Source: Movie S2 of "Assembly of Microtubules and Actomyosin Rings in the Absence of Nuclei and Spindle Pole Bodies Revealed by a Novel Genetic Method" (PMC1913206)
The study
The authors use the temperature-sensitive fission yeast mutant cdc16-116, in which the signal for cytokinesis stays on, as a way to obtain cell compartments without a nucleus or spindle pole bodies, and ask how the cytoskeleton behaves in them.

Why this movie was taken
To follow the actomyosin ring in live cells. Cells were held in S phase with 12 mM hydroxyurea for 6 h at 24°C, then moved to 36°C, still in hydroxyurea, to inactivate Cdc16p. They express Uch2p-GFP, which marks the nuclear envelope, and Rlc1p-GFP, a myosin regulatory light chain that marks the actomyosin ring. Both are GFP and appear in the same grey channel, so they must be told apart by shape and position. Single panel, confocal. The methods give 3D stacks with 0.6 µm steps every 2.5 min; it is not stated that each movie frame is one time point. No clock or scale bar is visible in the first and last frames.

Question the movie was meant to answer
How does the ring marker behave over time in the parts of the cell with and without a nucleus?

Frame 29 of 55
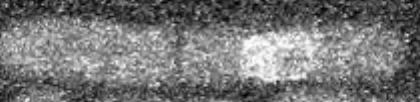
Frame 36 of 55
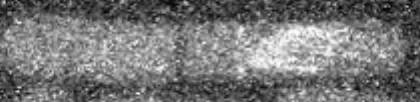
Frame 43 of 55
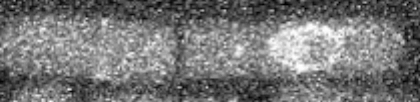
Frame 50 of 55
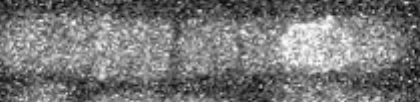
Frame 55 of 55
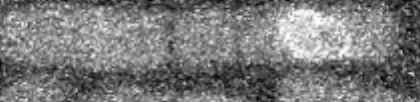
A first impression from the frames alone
Ring assembles without a nucleus or spindle pole bodies but stays open. Seen: Rlc1p gathers at opposite cortices from about frame 38, reads as a faint full-width band by about frame 44, and the cortical spots do not move inward to frame 53; frame 55 is too noisy to judge. The second ring of the nucleated compartment went from first spot to loss of its compact spot in about 15 frames. Established: the SIN signals from spindle pole bodies and supports ring constriction and septum synthesis. Inference: assembly can run from cytoplasmic and cortical factors, while constriction needs a local spindle pole body signal or something else the anucleate side lacks. This addresses the study's own question, so it is important here but not necessarily outside the paper.

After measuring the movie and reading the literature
Nucleus-free cell part builds a non-closing ring
In two filmed fission yeast cells walled into parts, a part without a nucleus built a faint division ring that stayed at full width for as long as it was filmed, while the measurable rings beside the nucleus closed; this is the source paper's own stated result.

Fission yeast divides with an actomyosin ring that normally closes under a signal, the SIN, organised at the spindle pole bodies. In cdc16-116 cells held in S phase the signal stays on and off-centre septa cut off compartments without a nucleus. What makes a ring fail there cannot be tested in these movies: they carry no spindle pole body or SIN marker, no septum stain and no rescue.

The observation holds. In S2 Rlc1p gathers at one plane of the large anucleate compartment: nothing to frame 30, 3.5 standard deviations above other planes at frames 36-40, 10.1 at 41-45. Single frames are noisy and some show no clear spot, but the ring is present to frame 54. Its two edges stay 50-58 pixels apart in a cell 61-66 pixels wide, while the second nucleated-side ring falls from 44 pixels to 1.

S1 repeats it in a second cell. Across both cells, rings formed in 2 of 4 anucleate compartments; the two small middle compartments showed none. Both rings, 2 of 2, stayed open, whereas 3 of 3 measurable nucleated-side rings narrowed. S2's first ring was too irregular to count, and S3 gave no usable test. In S1 a third nucleated-side ring appears about four frames after the anucleate one, equally faint, and narrows first. That speaks against late timing, general sickness or scarce Rlc1p alone, but it is one pair of rings, and that ring's final disappearance could be loss rather than closure.

The cause is inference. Missing spindle pole bodies are shown only in a separate fixed strain. Removing SIN kinases from spindle poles lets rings assemble and then collapse, and lowering Sid2p/Mob1p delays constriction. Against a strict need for a continuing signal, isolated rings contract with ATP. Shortage of other components or failed septum synthesis was not separated.

None of this is new. The paper, the nearest work, reports Rlc1p rings in 8 of 77 anucleate cells, says they are dimmer and fail to constrict, and proposes that spindle pole bodies or other nuclear structures may be needed for constriction but not assembly. Fig 4b shows it; Figs 1-3 give the setting. One mismatch: the text says the rings disassemble in 20-50 minutes, which neither deposited movie clearly shows. The result is real in these two cells and already the source paper's own conclusion, so I score it low.

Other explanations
1. Shortage of other ring parts or of new gene products (nucleus, not SPB). For: the authors call anucleate rings less intense and less robust; the earlier nucleated ring in S1 is brighter (about 29 against 17-18). Against: S1's third nucleated ring has similar brightness and closes; in S2 the anucleate ring (22.6) is only slightly below the second nucleated ring (24-29). Rlc1p alone was measured. About 25%.
2. Failure of septum synthesis rather than of ring tension; not separable without a septum stain and may be downstream of SIN loss. About 15%.
3. Constriction delayed beyond the movie. For: only about 17 frames in S2. Against: no narrowing over about 24 frames in S1. About 12%.
4. Cortical patches or cables, not a ring. For: spots dominate and single frames are noisy. Against: full-width line in mean images and phalloidin rings in anucleate cells (Fig 4a). About 7%.
5. Noise or display artefact: under 2%.
6. Shared cytoplasm through an unfinished septum: the septum line is dark from about frame 18, and FRAP in the paper gives 4 of 408 leaky cells; no FRAP on this cell.

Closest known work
PMC1913206 (opened, nearest): same movie, same result, same proposed explanation; nothing of the finding is left as new.
PMC2213707 (opened passages): Nuc2p overexpression removes Cdc7p/Sid1p from SPBs; Rlc1p rings assemble, fail to constrict and collapse. Same split of assembly from closure, but in nucleated cells.
PMC6446504 (opened passages): less Sid2p/Mob1p at the division site delays constriction onset; only a delay, nucleus present.
PMC5344676 (opened passages): rings in isolated cell ghosts contract on ATP addition, so a mature ring can contract outside a living cell; this counts against a continuing SPB signal being mechanically indispensable.
PMC11708228 (opened passages): ppc89 mutants form and constrict an extra ring in one daughter and give anucleate compartments; rings inside those were not found in the passages read.
PMC5863765 (opened passages): ring placement without spatial cues; different question.

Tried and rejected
- Slow closure in S2: no trend in separation or spread.
- Chance columns: about 100 control positions.
- Drift, bleaching, saturation, repeats: checked.
- Ring dimming in S1: depends on flank choice (18.8 to 13.6 in a check, flat 17-18), so I drop the claim that it dims.
- 'Dimmer anucleate ring': holds against S1's early nucleated ring, hardly in S2 and not against S1's third ring.
- Same start time for S1's two late rings: corrected, the nucleated one is about 4 frames later.
- After frame 37 the S1 third-ring signal is near zero (-1.8; 1.2), so its last stage could be loss rather than closure; narrowing before that is seen in checks.
- Rings in middle anucleate compartments: none convincing.
- S2's first ring and S3: not usable as tests.
- Ten searches were used; those run on anucleate cells and SPB/SIN found no other anucleate-ring study in the open set.

